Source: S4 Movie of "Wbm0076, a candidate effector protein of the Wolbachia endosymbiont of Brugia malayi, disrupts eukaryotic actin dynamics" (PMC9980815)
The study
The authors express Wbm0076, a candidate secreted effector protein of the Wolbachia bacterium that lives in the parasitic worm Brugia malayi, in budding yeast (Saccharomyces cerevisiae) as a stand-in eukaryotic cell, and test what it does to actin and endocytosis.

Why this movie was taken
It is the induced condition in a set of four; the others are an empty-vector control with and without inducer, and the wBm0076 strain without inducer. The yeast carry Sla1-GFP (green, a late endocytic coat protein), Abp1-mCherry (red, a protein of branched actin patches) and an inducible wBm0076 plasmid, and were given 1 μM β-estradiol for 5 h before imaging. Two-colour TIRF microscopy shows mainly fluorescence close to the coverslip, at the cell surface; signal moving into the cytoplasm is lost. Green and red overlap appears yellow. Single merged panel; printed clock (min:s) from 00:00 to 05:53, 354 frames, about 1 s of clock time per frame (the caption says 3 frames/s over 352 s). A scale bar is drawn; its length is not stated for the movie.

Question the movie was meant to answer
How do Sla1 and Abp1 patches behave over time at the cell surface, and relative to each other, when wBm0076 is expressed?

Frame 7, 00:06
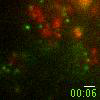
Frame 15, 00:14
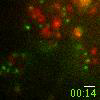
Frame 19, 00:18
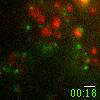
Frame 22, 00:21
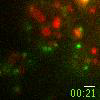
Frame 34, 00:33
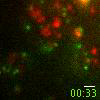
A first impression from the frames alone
Large Abp1 assemblies and many compact Sla1 coats seem to lie at different depths. Seen: around 00:18-00:21 the central Abp1 patch and the dual site sharpen, while the Sla1 coat lying between them almost disappears and the isolated left coat fades. All return in place by 00:43. Around 05:02-05:12 the Abp1 assemblies blur strongly, while the isolated left coat stays more distinct. Inference: a simple tilt should not dim a site lying between two that brighten, so the focus drift acts as an accidental depth scan of two layers. The persistent actin may therefore sit beneath the membrane as cytoplasmic bodies instead of being stalled cortical patches. Established: yeast lacking the Ark1/Prk1 kinases form actin clumps that also hold endocytic proteins. A channel focus offset is not enough by itself, because Sla1 below the dual site and beneath the cluster sharpens together with Abp1.

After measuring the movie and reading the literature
A focus slip reveals differing depths in yeast
During one brief focus slip, most bright actin clumps in yeast making a Wolbachia protein sharpened while their nearest coat spots blurred, but this did not repeat in two later focus changes and does not show that the clumps lie inside the cell.

No bead calibration, z-stack or membrane marker exists for this movie, so depth cannot be measured, and the contrast between actin and coats failed to repeat in the two later focus changes. Within those limits, the following stands.

In yeast making Wbm0076, small Sla1 coats and broad Abp1 bodies stand almost still. The first reader noticed that at about 14-33 s some sharpen while others fade, and read this as two depths.

The event is real. With no lateral movement beyond 0.05 px, the left coat widens from 1.6 to 2.6 px and recovers in place, while green material below the dual site narrows from 3.9 to 1.6 px. The coat between the central Abp1 patch and the dual site falls to about 0.4 of its earlier contrast as both neighbours brighten. The spread among green sites is several times that of ordinary periods. A focus slip is the best cause, and a flat tilt does not fit.

Two tidy layers are not shown. Sla1 sites fall into both classes: those bordering the dark gap mostly sharpen, those further inside mostly fade, as curved cell undersides would give. Across the field, Abp1 and Sla1 do not differ significantly in event 1 or in the late blur, where the left coat is an unusually resistant example. In both vector controls, coats also change in opposite directions around focus-like jumps.

A narrower contrast remains for one event. In the upper group, 6 of 7 Abp1 sites change more positively than their nearest coat, 5 of 7 beyond any steady-period difference; one goes clearly the other way. Blurring the coats to actin width leaves the sign difference. But the later events give 1 of 7 and 1 of 7 large differences in the expected direction, and a surface through the coats predicts them too poorly to help. A red-green focus offset is a strong rival, since a splitter was used; the dual site, moving alike in both colours, argues against a large one.

The paper calls the patches cortical yet proposes actin uncoupled from coats, likening it to detached actin in sla2 mutants. Fig 2A shows large Abp1 blobs inside the outline; its Sac6 row and Fig 3B look mostly peripheral. Cytoplasmic actin clumps are established for Pan1 phosphorylation mutants.

So: observation confirmed; two-layer reading only partly supported; detachment from the membrane untested, about 20%. Frames before about 00:45 and from 05:00 to 05:25 should be avoided when intensity or colocalisation is measured.

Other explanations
1. Fixed red/green focus offset, about 40% as main cause of the red-green contrast. For: DualView splitter; red exceeds nearby coats in all three cell groups; a channel term raises pooled plane R2 from 0.14 to 0.30. Against: the dual site, integrated green/red 0.45-0.54 against about 0.1 at (56,22), changes the same way in both (+0.40 red, +0.51 to +0.66 green), and some S2 spots refocus in both, e.g. (54,84) green 42->62, red 31->89. Subsampling and turnover weaken both.
2. Large size damps the response. Run: blurring green to the red width shrinks coat swings (e.g. -1.90 to -1.54, -0.96 to -0.51), but 6 of 6 dimming coats stay negative and 6 of 7 Abp1 sites positive. Size contributes; it does not explain the sign difference.
3. One tilted plane: under 5%.
4. Synchronous coat disassembly and return: under 3%; width change and simultaneous opposite changes oppose it.
5. Compression: makes false red dots on coats, not the green swings; under 5%.
6. Autofluorescent or dying material at the dual and top-right sites: not excluded.
7. Slow change or turnover of Abp1 coinciding with event 1: not excluded, given no repeat; about 10%.

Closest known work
Nearest: PMC9980815 (source, opened) already shows Sla1/Abp1 separation and large Abp1 blobs and proposes uncoupled actin. Left as new: only an uncalibrated hint, from one focus slip, that 5 of 7 Abp1 sites focus apart from their nearest coats.
PMC6160203 (passages read): same protein raises Abp1 puncta number and cell size; calls patches cortical; passages read give no Sla1 height.
PMC4775215 (passages read): pan1-18TA, like ark1/prk1 loss, gives cytoplasmic actin clumps with endocytic proteins and early endosomes; 95% of Pan1-18TA is in clumps or peripheral patches, whereas most Abp1 bodies here have little green.
PMC4114835 (passages read): low latrunculin stops Sla1 movement; not large Abp1 bodies.
sla2-delta comet tails: known only through the source's reference 69, not opened.

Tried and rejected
Drift and repeated frames: rejected. Steady windows as null: exceeded in event 1 for green spread and for 5 of 7 Abp1-coat pairs. Single plane: rejected. All coats versus all actin: not significant in event 1 (p=0.12) or dip (p=0.59). Replication in event 2 and dip: failed. Coat-surface fit: dropped as evidence after leave-one-out error 1.27. Size-matched blur: does not remove the sign difference. Event 1 and event 2 site responses agree only loosely (r=0.37 green, 0.50 red). A site's event-1 response does not predict its dip for green (rho=0.11) but does for red (rho=-0.74); two focus events should have ranked the coats consistently if height alone set the response. Control movies as channel calibration: inconclusive. No absolute heights: no z calibration, unlabelled bar.

